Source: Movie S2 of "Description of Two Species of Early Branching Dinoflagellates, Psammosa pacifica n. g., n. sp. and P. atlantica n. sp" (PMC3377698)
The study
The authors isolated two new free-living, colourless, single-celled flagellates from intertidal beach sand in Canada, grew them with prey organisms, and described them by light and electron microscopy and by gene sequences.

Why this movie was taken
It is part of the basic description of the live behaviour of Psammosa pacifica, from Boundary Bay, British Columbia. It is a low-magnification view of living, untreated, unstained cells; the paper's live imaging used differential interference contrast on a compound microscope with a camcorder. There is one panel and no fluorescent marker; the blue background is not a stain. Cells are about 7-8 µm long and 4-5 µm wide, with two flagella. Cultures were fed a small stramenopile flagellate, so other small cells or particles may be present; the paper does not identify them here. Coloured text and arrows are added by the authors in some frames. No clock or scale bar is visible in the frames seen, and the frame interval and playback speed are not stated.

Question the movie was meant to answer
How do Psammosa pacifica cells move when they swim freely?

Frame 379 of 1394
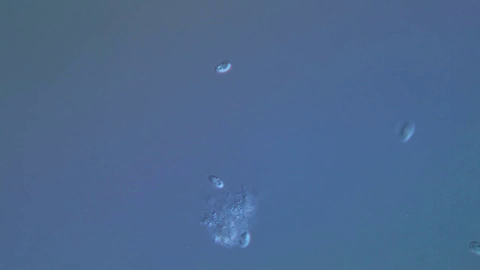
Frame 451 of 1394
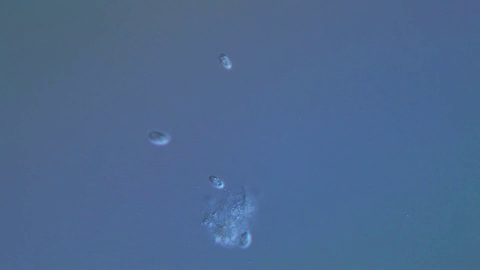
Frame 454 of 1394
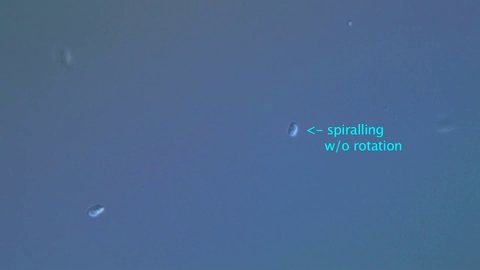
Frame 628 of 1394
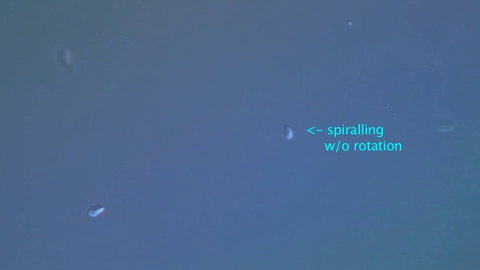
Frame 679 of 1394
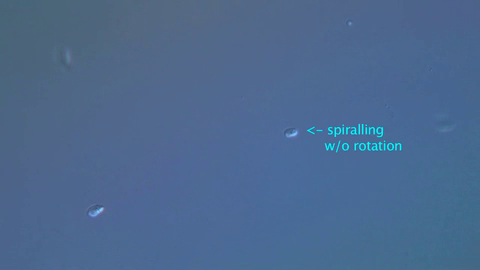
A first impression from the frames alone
Rolling runs and flat spirals may share one rotation period of about eight to ten frames. Seen (notes): the straight runner sways about every eight frames, the tracked cell's spirals turn about once in ten, and its two tips out of plane during rest last about nine frames each. Established: a microswimmer with constant speed and body rotation traces a circle when the rotation axis is perpendicular to travel, and a helix when part of the axis lies along travel. Inference: the switch could tilt a rotation axis of nearly constant rate instead of starting or stopping roll, and each brief tip could be a single cycle of the same motion. The match comes from different cells, the second spiraller is slower (about thirteen frames), and the frame interval is unknown, so it may be coincidence.

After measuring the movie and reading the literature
Rolling and circling probably lack one rate
In the one flagellate that could be followed both running and circling, its side-to-side weave and its circling differed in tempo, and two of three circling cells changed tempo, so a single fixed rotation rate is not supported, although true body roll could not be measured.

Psammosa pacifica has two ways of moving. Its authors say it rolls as it swims through open water, and that on the bottom it turns in tight circles about its tip without rolling. The first reader noticed that the zigzag of a run, the turning of a circle and two brief tips at rest all last about eight to ten frames, and suggested one rotation of nearly fixed rate whose axis tilts at the switch.

What this movie cannot test comes first. Body roll, the three-dimensional axis and the flagella are not resolved, and that the weave equals roll is inferred. Only every third frame is available, so fast rhythms may be folded.

The starting numbers are sound. The runner at 298-373 weaves every 8.25 frames, far above a shuffled control. The tracked cell circles every 9.6 frames in one bout and 9.8 in another, and the first spiraller every 10.3.

The decisive comparison is within one cell, and only one cell allows it. Fitted together, its three runs weave every 7.4 frames (shuffle p = 0.005), while 9.6 frames explains under 2% of the variance. An artificial 9.6-frame weave on the same paths was recovered at 9.63, so a match would have been seen. The evidence is modest: one of three runs passes alone, the shuffle control is optimistic, and an earlier stretch of the same cell shows no significant weave. If the weave is folded it would be 5.0 frames, which widens the gap.

The circling rate is not fixed in two of three spiralling cells. The tracked cell, labelled by the authors as spiralling, takes 18-20 frames per circle at 1204-1219, then roughly doubles its rate. The second slows from about 10 to about 15. Two other runners weave every 6.8 and 12.0 frames. One of two tips ends about 35 degrees from where it began, so it is not a closed cycle. In Movie S3 one large cell lurches about every 34 frames while looping far more slowly, a qualitative hint only.

The simplest reading is the authors' own: two gaits with separate, variable rates, about 65% likely. Steady circling near ten frames in three bouts leaves room for a preferred circling rate. A tilting axis with changing rate is not excluded, but matching periods no longer support it. The nearest paper opened beyond the source shows non-rolling mouse sperm circling while rolling ones go straight; Chlamydomonas steering by the rotation vector is established. What remains is a set of periods for one species. As a side point, one of three circling cells turned clockwise and two counterclockwise.

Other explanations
1. One rotation of nearly constant rate whose axis tilts at the switch (first reader). For: 8.25 and 9.6 are similar; circling bouts cluster near 10. Against: same-cell mismatch (1 of 1), changing rate (2 of 3 spirallers), one of two tips not closing. About 10%.
2. Axis tilt with a rate that also changes, for example through wall drag. For: not excluded by any 2D measurement here. Against: nothing direct; but it no longer predicts matching periods, so the proposed evidence does not bear on it. About 20%.
3. Sampling artefact: the fast periods are folded. For: 7-10 frames is near the 6-frame limit. Against: slow circle joins the fast one with the same sense; sub-windows agree. About 5%.

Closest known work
Nearest paper opened beyond the source: PMC4354980 (passages). Mouse sperm that do not roll swim circles, clockwise or counterclockwise by which face is up; rolling turns an asymmetric beat into a straight average path. Same: rolling run against non-rolling circle, two circling senses. Differs: sperm, high-speed imaging, roll tied to beat.
PMC3377698 (opened, source): reports both modes and the switch; no periods in the passages read.
PMC7617974 (passages): Chlamydomonas; the angle between rotation vector and velocity sets line or helix and steering changes it. Differs: no surface circling.
PMC5325543 (passages): Euglena switches between straight, circular and on-site rotation under blue light. Differs: light driven.
PMC8387022 (abstract only): rolling bovine sperm. PMC5029502 (abstract only): flagellar apparatus, structure only.
What is left as new: only the measured periods for this species in this movie, with no new principle.

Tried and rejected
Roll from body brightness, area and aspect ratio: no consistent peak. Cubic detrending was replaced by a local quadratic fit; the 298 runner stayed at 8.3. The tracked cell's section 682-907 gave no significant weave (8.2 frames, 15% of variance, p=0.23) and the 718 runner gave only 5 points. Single runs 1261-1324 and 1333-1369 were not significant alone. Intermediate frames to undo folding could not be obtained. S3 as an absolute rate check was dropped because its playback speed is unknown.

